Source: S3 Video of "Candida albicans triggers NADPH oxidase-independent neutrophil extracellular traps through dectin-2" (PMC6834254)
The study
The authors mix mouse bone marrow neutrophils with C. albicans that is either coated with fresh mouse serum (opsonized) or not (unopsonized), and ask whether and how the cells release their DNA as neutrophil extracellular traps (NETs), and which receptors and signals are involved.

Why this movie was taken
It is one of three matching time-lapse movies. Here the neutrophils are Ncf-1-/-, lacking the p47phox subunit of NADPH oxidase, and the fungus is unopsonized; the other two show Ncf-1+/+ neutrophils with opsonized or unopsonized fungus. Blue: Draq5, a DNA dye that enters intact cells. Red: SYTOX Orange, a DNA dye that cannot cross an intact membrane. Green: GFP-expressing C. albicans strain OG1, described as pre-germinated, added at about four per neutrophil. Grey: transmitted-light view. Single panel, live confocal imaging; printed clock 0.0 to 3.1 h, 62 frames (about 3 min apart if evenly spaced). Scale bar 10 µm.

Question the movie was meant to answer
What happens to neutrophils without working NADPH oxidase, and to the shape, staining and location of their DNA, during about 3 h with unopsonized C. albicans?

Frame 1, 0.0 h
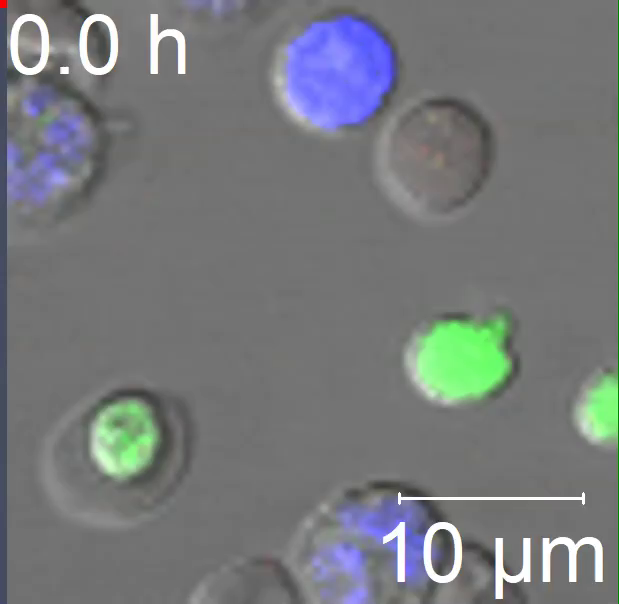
Mouse neutrophils are meeting *C. albicans*, a fungus they normally engulf and kill with granule proteins and oxidants. Phagocytes can bind unopsonized fungus directly through receptors such as Dectin-1 and CR3, whereas serum adds complement and any antibody as further ligands. Binding normally brings p47phox to the membrane to assemble NADPH oxidase. In many NET pathways, the resulting oxidants help granule proteases and myeloperoxidase loosen chromatin before it is released. These Ncf-1-/- cells cannot make that burst, so the movie tests what their DNA does without it.

At the start, the two recognizable neutrophils, at the left and lower edges, appear resting and intact: Draq5 marks separate nuclear lobes inside rounded cells, and no nucleus takes up SYTOX. The compact cell filled with uniform Draq5 also excludes SYTOX; it may be another marrow cell with a round nucleus, or a cell whose chromatin has already condensed. The neighbouring disc without DNA is probably an erythrocyte. One bright yeast cell bears a short outgrowth, consistent with early germination. Another, with patchy GFP, lies in or over a pale body with no visible Draq5; it could be engulfed, but one plane cannot establish that. No extracellular DNA is visible, so this is the pre-response baseline.

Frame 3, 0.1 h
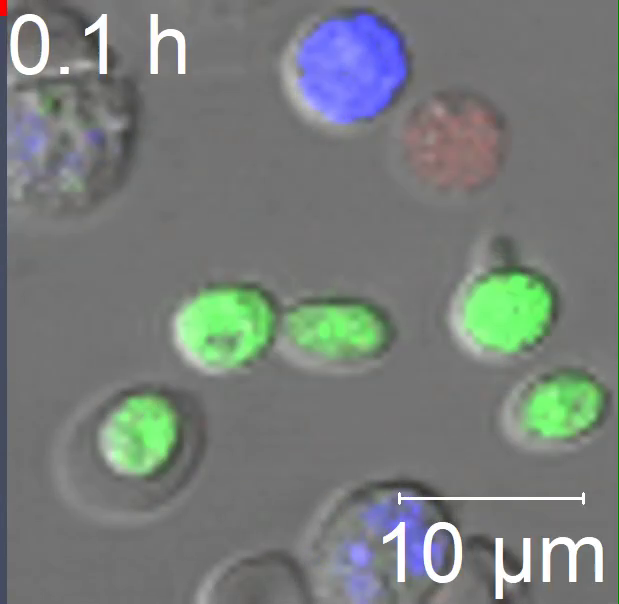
The fungus is still settling among the neutrophils, and there is no sign yet of DNA release. A GFP-bright mother yeast with an elongated partner, probably its daughter, has come into view. The pair brushed the pale body holding the other yeast, then swung clear, so they are probably drifting freely rather than bound. The yeast in the pale body keeps its place there, which suits engulfment or firm attachment but proves neither.

The left neutrophil is motile: it put out a short projection and has now pushed farther into view. Its Draq5 lobes look fainter and broken up, most likely because the nucleus left the focal plane as the cell moved. The lower neutrophil keeps separate lobes, and both exclude SYTOX.

The disc without Draq5 now shows weak, diffuse signal in the SYTOX channel and has lost its sharp edge. If it is an erythrocyte, it has probably become leaky and is binding dye nonspecifically, though a focus shift could contribute; without a visible nucleus, this is not evidence of a NET.

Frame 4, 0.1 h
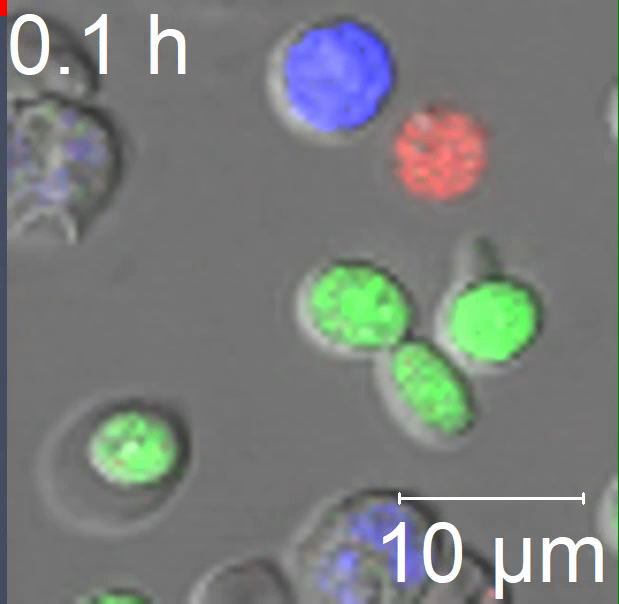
The neutrophils still hold their DNA inside intact cells, while the small disc near the compact Draq5-filled cell has gone from faint to strong SYTOX staining within about 3 min. Its staining is even, with no Draq5, although Draq5 would mark any nucleus here. Together with its diameter of about 6 µm before it leaked, this still favours an erythrocyte or another enucleate cell that has lost its membrane barrier, over a dying nucleated cell. A marrow reticulocyte would probably carry enough RNA to bind dye, though nonspecific binding is possible. Its staining stays sharply bounded and no fungus touches it, so this is neither visible DNA release nor a clear response to *Candida*.

The left neutrophil has rounded its outline and raised a thin fold at its lower edge, consistent with actin-driven membrane activity. Both recognizable neutrophils keep patchy Draq5 and exclude SYTOX.

The yeast pair has swung over to the germinating yeast while staying joined, which supports a mother and daughter still attached and unanchored to a phagocyte. The yeast associated with the pale body keeps its position there.

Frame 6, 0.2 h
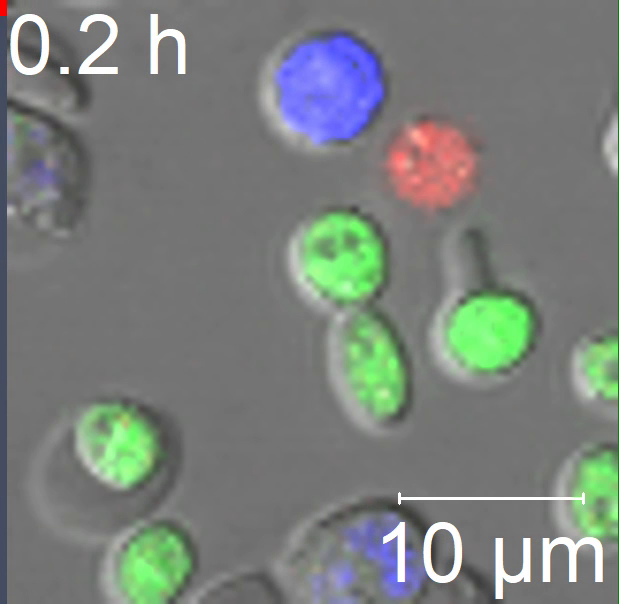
The germinating *C. albicans* cell appears to be extending its germ tube while the neutrophils keep their DNA inside. The projection has lengthened by roughly 1 µm, consistent with a hypha growing by delivery of vesicles to its tip, although a change in tilt could add to the apparent length. The tube shows little GFP, perhaps because it lies outside the confocal slice. Dark holes in the GFP of the mother yeast are probably vacuoles.

The left neutrophil ruffled its surface, then narrowed and drew back, so it can still remodel its actin without NADPH oxidase. Both recognizable neutrophils retain Draq5 and exclude SYTOX.

The yeast at the pale body has shifted and now crosses its rim, which weakens my engulfment and firm-attachment readings; it may simply lie over the body. More yeast have settled nearby. The SYTOX-positive disc remains compact, with no DNA strands spreading from it.

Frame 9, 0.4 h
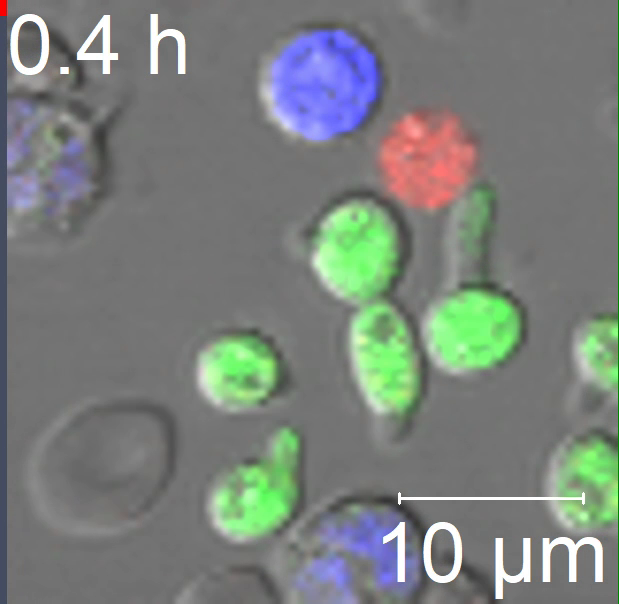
*C. albicans* is switching from yeast to filamentous growth before any neutrophil visible here has captured it. The leading germ tube is now about 1.5-2 µm longer and its GFP runs toward the tip, supporting real growth with cytoplasm filling the tube. The joined pair shows small projections on both cells, probably new germ tubes. Another yeast displays a tube that appeared within one or two frames, too fast for growth alone, so it probably rotated into view. That yeast has moved close to the lower neutrophil, but no cup or engulfment is visible.

The yeast has left the pale body entirely, ruling out my earlier idea that it was engulfed. The empty, smooth, DNA-free body has a faint central dimple and is probably an erythrocyte or its ghost.

The left neutrophil became angular, then rounded up again with a fine spike, so its membrane stays active. Both neutrophils keep patchy, SYTOX-excluding nuclei, and no DNA has been released.

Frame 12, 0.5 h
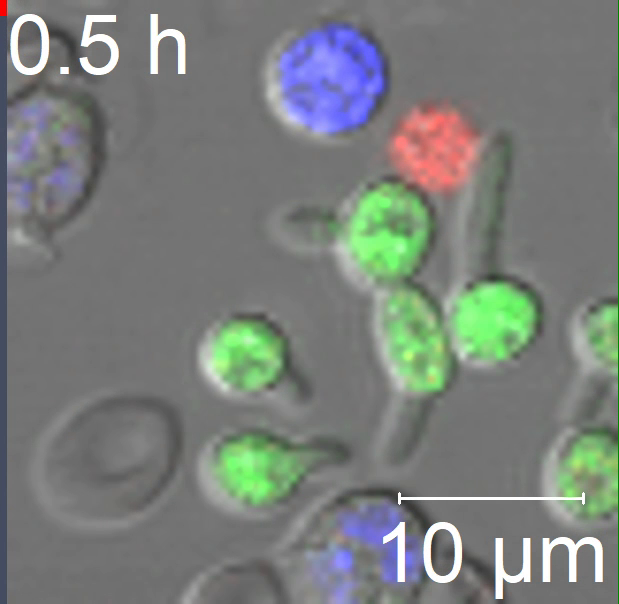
*C. albicans* is now committed to filamentous growth, and it is outpacing the neutrophils. The leading germ tube has added about 2 µm in roughly 9 min. That fits steady tip growth fed by polarized secretion, and the similar gain on both cells of the joined pair confirms that their small projections were germ tubes. The lone round yeast now shows a thin tube too. GFP in the leading tube has dimmed as it lengthened, probably because the tube tilted out of the slice or filled with vacuoles.

The yeast beside the lower neutrophil has swung its tube around, so it is still unanchored, and no phagocytic cup has formed. In other work, filaments too long to engulf favour NET release, so delayed capture could matter later.

The left neutrophil lost its spike, rounded up and made a new small projection below; its Draq5 faded and partly returned, which suggests focus or nuclear movement rather than DNA loss. Both neutrophils still exclude SYTOX, and the SYTOX-positive disc remains compact.

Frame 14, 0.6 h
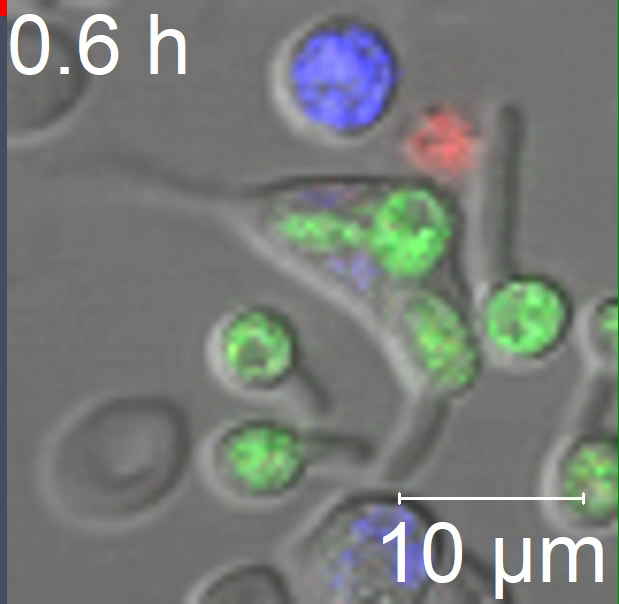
The left neutrophil has turned from idling to hunting, and is now engulfing the joined *C. albicans* pair. It crawled about 10 µm in roughly 3 min, met the mother's germ tube front first, then within about 3 min more spread around that tube, the mother and much of the daughter. The drawn-out rear tail fits actin pushing the front while the back detaches. The direct path suggests chemotaxis, though a chance encounter is possible. Capture without serum probably uses CR3 or Dectin-1 binding fungal wall glucans, and it evidently does not need NADPH oxidase. My view that the fungus was outpacing the neutrophils was premature.

Draq5 patches lie on either side of the mother's germ tube, so the nucleus is probably squeezed aside by its cargo. The cell excludes SYTOX, so this is live uptake, not NET release. The daughter's germ tube still projects outside, leaving engulfment incomplete. The SYTOX-positive disc looks smaller and ragged, perhaps displaced or out of focus.

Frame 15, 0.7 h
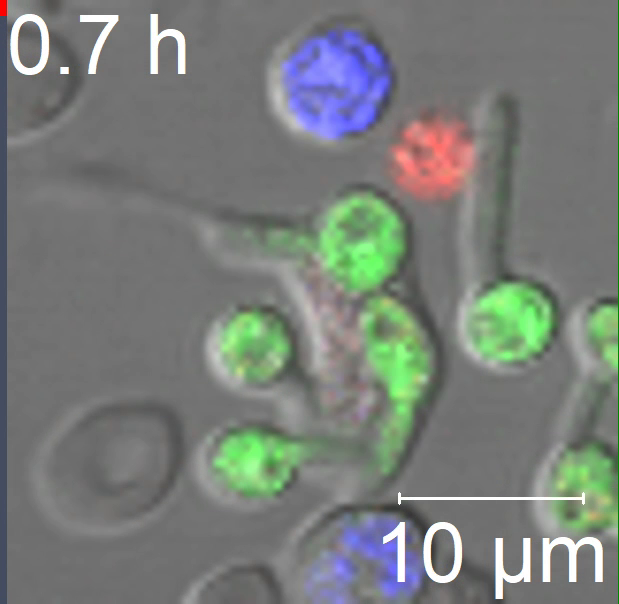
The left neutrophil is extending its uptake along the *C. albicans* pair, moving most of its body from the mother's germ tube to beside the daughter. The daughter's germ tube, which stuck out before, now lies largely within the neutrophil's outline, so engulfment has probably advanced, though one plane cannot show a sealed phagosome. The mother's tube sits in a narrow sleeve leading into the persistent tail. Actin probably drives this spreading, while the stiff filaments set the cell's stretched shape.

The Draq5 patches have given way to faint mixed Draq5 and SYTOX-channel speckle in the cell body. This could mean the nucleus left the slice, with background or slight dye entry remaining; it is far weaker than the dead remnant and is not DNA release. The lower neutrophil keeps its Draq5 and excludes SYTOX.

Other germ tubes now abut the feeding cell, and the leading tube has reached about 10 µm. The SYTOX-positive disc is round again, so its ragged look was probably focus.

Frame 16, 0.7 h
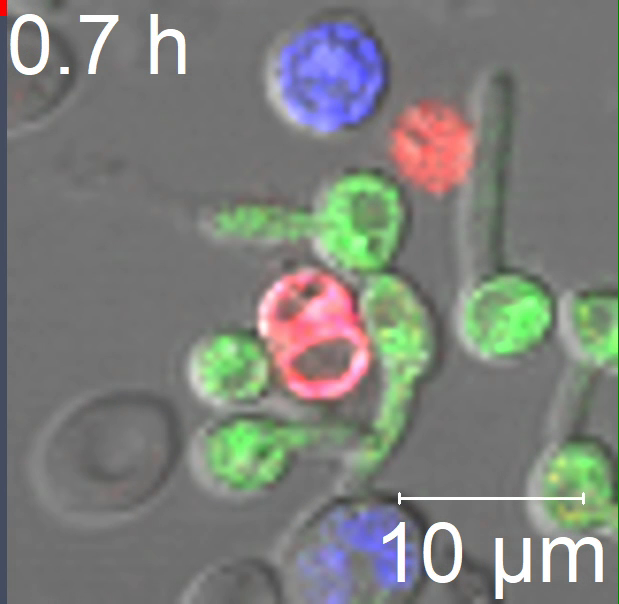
The feeding neutrophil has lost its membrane barrier within about 3 min: SYTOX now floods its nucleus, overlapping Draq5, while its long tail has faded and the sleeve around the mother's germ tube is gone. This looks like abrupt lysis of a cell that was crawling and engulfing minutes ago. The cause is not visible; strain from stiff filaments, fungal damage or an oxidase-independent death program are all possible, and its genotype rules out only a burst of its own.

The DNA is not yet a NET. It stays sharply bounded as two joined rings, with holes that contain no fungus. Mouse neutrophil nuclei are often ring-shaped, so the nucleus has probably kept much of its architecture, perhaps with some swelling. The previous faint speckle may have been early dye entry, but the nucleus also seems to have returned to the slice.

The *C. albicans* pair keeps its GFP and tubes, so uptake has not visibly destroyed it. The lower neutrophil still excludes SYTOX.

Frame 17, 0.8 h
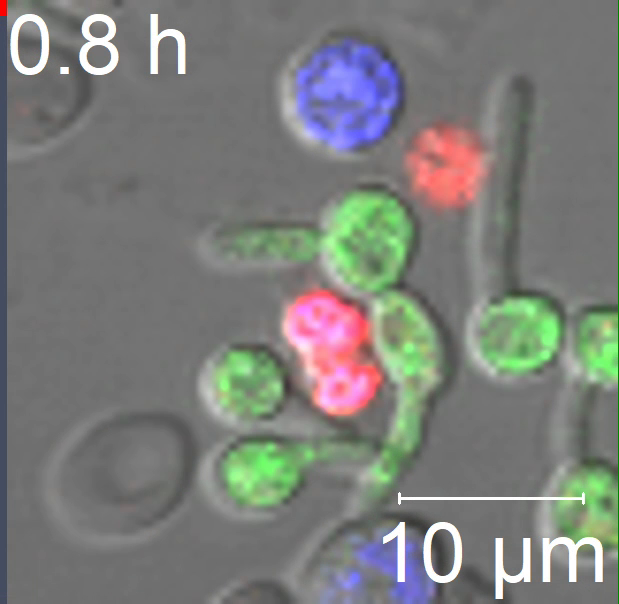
The lysed neutrophil's nucleus is settling into a compact, lobed mass instead of unravelling. SYTOX and Draq5 still overlap, but the two wide rings now look like knobbly lobes with only small central gaps, and the outline is slightly narrower. Chromatin may be collapsing inward after the cell broke, or filling the holes as it loosens. A focus shift could explain part of this, since the mother yeast's vacuole also disappeared. The narrower outline argues against the swelling I suggested earlier. No strands reach the fungus, so this is DNA exposed by a ruptured membrane, not a spread NET.

*C. albicans* appears to have survived the encounter: both tubes of the formerly engulfed pair, like the leading tube, have probably gained about half a micrometre, close to their earlier pace. Continued growth with GFP retained suggests that the brief uptake did not disable the pair. The daughter's tube tip now abuts the lower neutrophil, which keeps its Draq5 and excludes SYTOX, with no cup visible.

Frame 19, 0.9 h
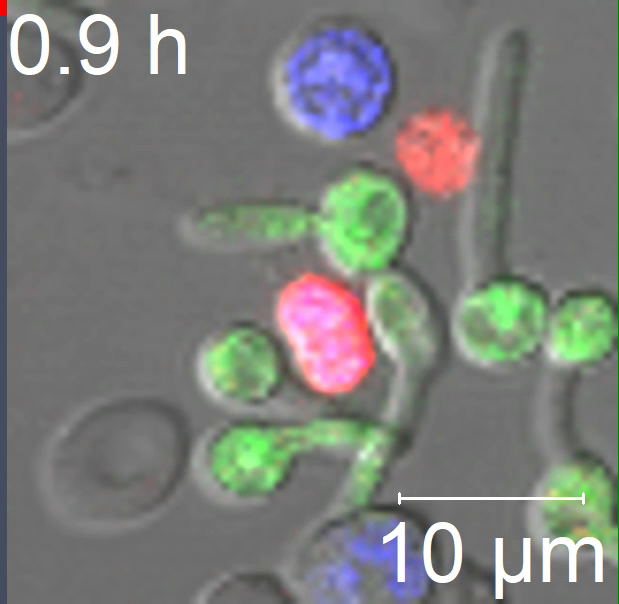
The lysed neutrophil's nucleus is losing its lobes: over about 6 min the two knobbly halves merged into one smooth, bean-shaped mass, and the central gaps filled. Its length barely changed while the waist widened, so the inward collapse I suggested now looks less likely than chromatin loosening and spreading into the spaces between lobes. Granule proteases freed by lysis could cut histones and lamins, and ion changes could also relax chromatin, neither needing NADPH oxidase; both are guesses. Delobulation precedes DNA release in many NET pathways, but here SYTOX and Draq5 remain in one sharply bounded body, so this is not a NET.

*C. albicans* keeps filamenting beside it: the leading tube gained roughly 1.5 µm and the mother's tube somewhat less. The daughter and the base of her tube have dimmed while GFP persists nearer the tip, which suits vacuoles filling older parts as cytoplasm moves forward, though focus may contribute. The lower neutrophil still excludes SYTOX despite its contact with that tube.

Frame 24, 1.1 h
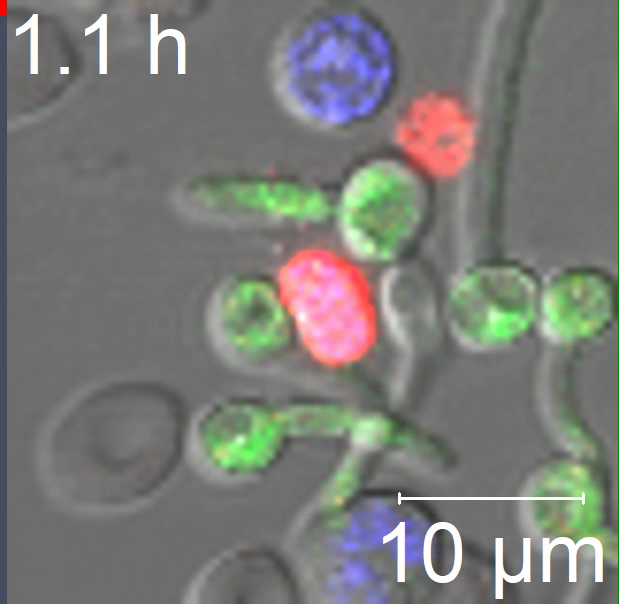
The lysed neutrophil's nucleus has finished rounding off, and its DNA is still not spreading. Over about 15 min the remaining waist smoothed into an oval no larger than before, with SYTOX and Draq5 overlapping to a sharp edge. This weakens my guess of continued loosening: chromatin probably filled the spaces between lobes and then stopped, perhaps held by residual lamina or its own cohesion. A round yeast now abuts it, but no DNA strands extend onto the fungus.

*C. albicans* keeps growing. The leading tube has passed out of view, the mother's tube gained about 1.5 µm, and another tube emerged about 3 µm beyond the crossing. The daughter has lost most of her GFP, supporting vacuolation, though focus still contributes.

The lower neutrophil's margin now runs up beside the daughter's tube, and faint GFP overlaps the cell. It may be starting to envelop the tip, or the tube may be growing over it. Its Draq5-labelled nucleus still excludes SYTOX.

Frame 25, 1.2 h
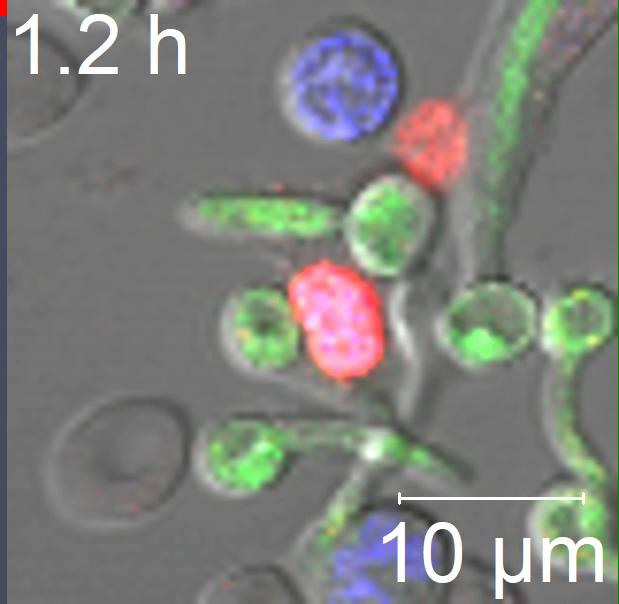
A second phagocyte seems to have reached *C. albicans*: a flat, pale body has arrived along the leading hypha, its margin tapering down one side of the filament toward the mother yeast. It is probably a neutrophil spreading on a filament too long to swallow, again without serum or its own oxidase. Its faint mixed Draq5 and SYTOX-channel speckle resembles the first feeding neutrophil just before lysis, but no nucleus is visible, so its identity and membrane state are uncertain. The SYTOX-positive remnant beside the filament has been displaced and tapered, perhaps pushed by this cell.

GFP is bright again in the leading tube, so its earlier dimming was largely focus or tilt; a large vacuole in its mother yeast confines GFP to a cap. The crossing tube gained about 0.7 µm, and the pair mother's tube about 0.3 µm, the same pace it has held since the first neutrophil lysed, so brief uptake has not yet visibly slowed it.

The lysed nucleus stays compact, slightly indented beside the abutting yeast, with no DNA strands. The lower neutrophil, still touching the daughter's tube, excludes SYTOX.

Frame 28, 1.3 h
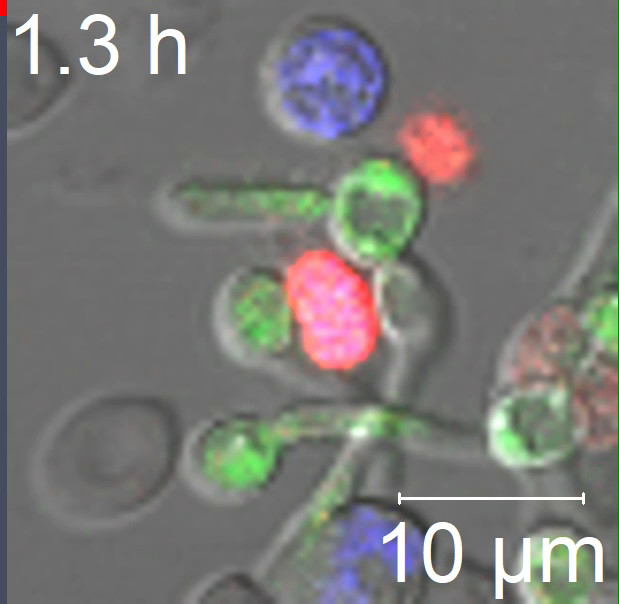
The second phagocyte is hauling the leading *C. albicans* filament while spreading around its base. Over about 9 min its body slid down to the mother yeast, and the yeast was shifted about 6 µm, with its GFP cap and large vacuole still recognizable. Actin-driven traction probably supplies this force, again without serum or the cell's own oxidase. Pale Draq5 patches appeared first on one side of the filament, then the other. This supports a live neutrophil with a nucleus displaced by its cargo, though most of the nucleus lay outside the slice. The Draq5 has now given way to SYTOX-channel speckle in lobe-like areas, which could be early dye entry or granular background; it is far weaker than the lysed nucleus, so lysis is not established.

The pale oval emerging beside the lysed nucleus is probably the GFP-poor daughter yeast rotating into focus; it appeared too fast for growth. The lysed nucleus keeps its compact oval with no strands, and the lower neutrophil still excludes SYTOX. The crossing tube gained nearly 1 µm.

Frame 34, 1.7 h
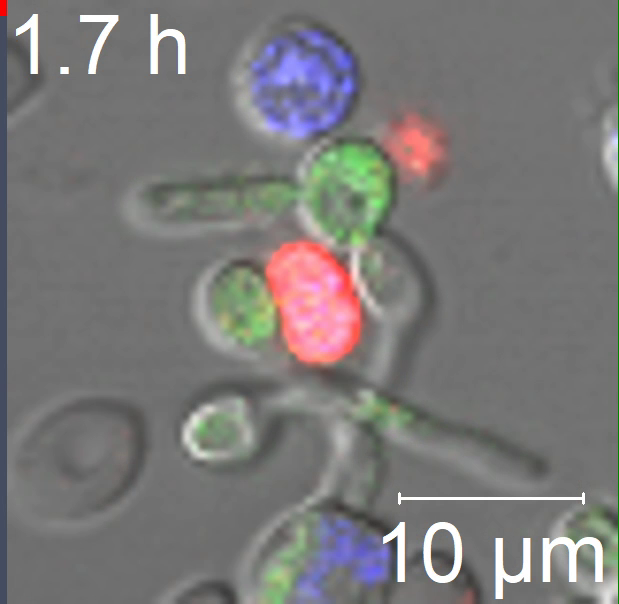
The lower neutrophil appears to be enclosing the *C. albicans* filament it has touched for some time. At about 1.6 h its tapered margin beside the daughter's tube rounded up within about 3 min, and a broad GFP segment now lies inside the cell beside the Draq5-labelled nucleus. A narrow sleeve leads up the filament, as in the first feeding cell. This suggests actin-driven uptake, though overlap could mimic it. The cell still excludes SYTOX.

The second phagocyte moved out of view with its hypha. Its faint SYTOX-channel speckle never brightened before it left, favouring granular background over lysis.

The crossing tube gained about 3 µm, while its mother yeast suddenly narrowed and dimmed, probably by tilting out of the slice. The pair mother's tube, which had been adding about 0.3 µm every 3 min until about 1.2 h, gained only about 0.3 µm in this whole interval of roughly 0.3 h. Since the crossing tube kept growing, my claim that uptake left the pair undamaged is less secure; delayed granule-mediated injury is possible.

The lysed nucleus remains a bounded SYTOX- and Draq5-positive body nearly an hour after rupture, only about 5% larger in area than at 1.3 h, so membrane loss alone has not produced a spread NET.

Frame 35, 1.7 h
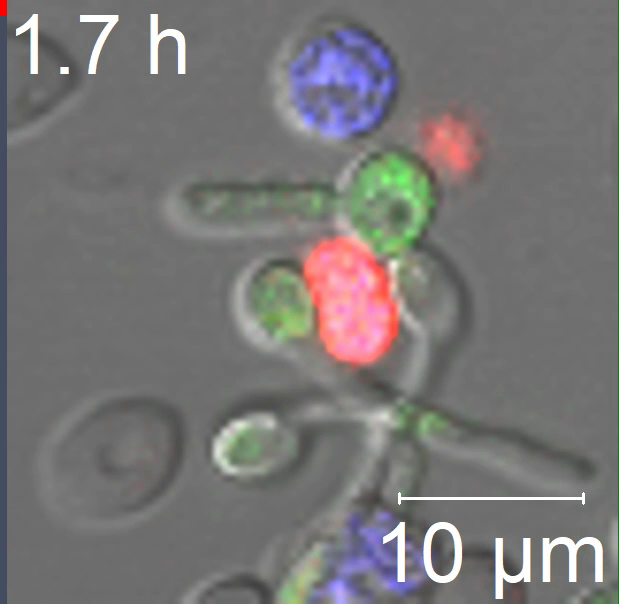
The lower neutrophil's interior has changed abruptly around its *C. albicans* filaments. Within about 3 min the smooth, rounded cell became coarse and lumpy in transmitted light, its clean dark margin broke up, and Draq5 went from broad patches to coarse grains reaching up to where the filaments enter. The cell is probably reorganizing its cytoplasm and nucleus rather than simply crawling; early damage, a death program or traction along stiff cargo could each produce this. SYTOX is still excluded, so whatever has begun precedes loss of the membrane barrier, and no DNA has been released. The internal GFP segment looks narrower, and complete engulfment remains unproven.

Tilting of the network clarifies the filaments: two seem to enter this cell, the daughter's tube and one curving down from the small yeast, so my "sleeve" may partly be a second hypha. The crossing tube now appears to run from the yeast abutting the lysed nucleus, making my assignment to the small yeast doubtful. That small yeast has regained its oval outline, supporting tilt over shrinkage.

The lysed nucleus keeps its compact, faintly waisted shape with SYTOX and Draq5 together. The pair mother's tube shows no clear growth, consistent with a stall.

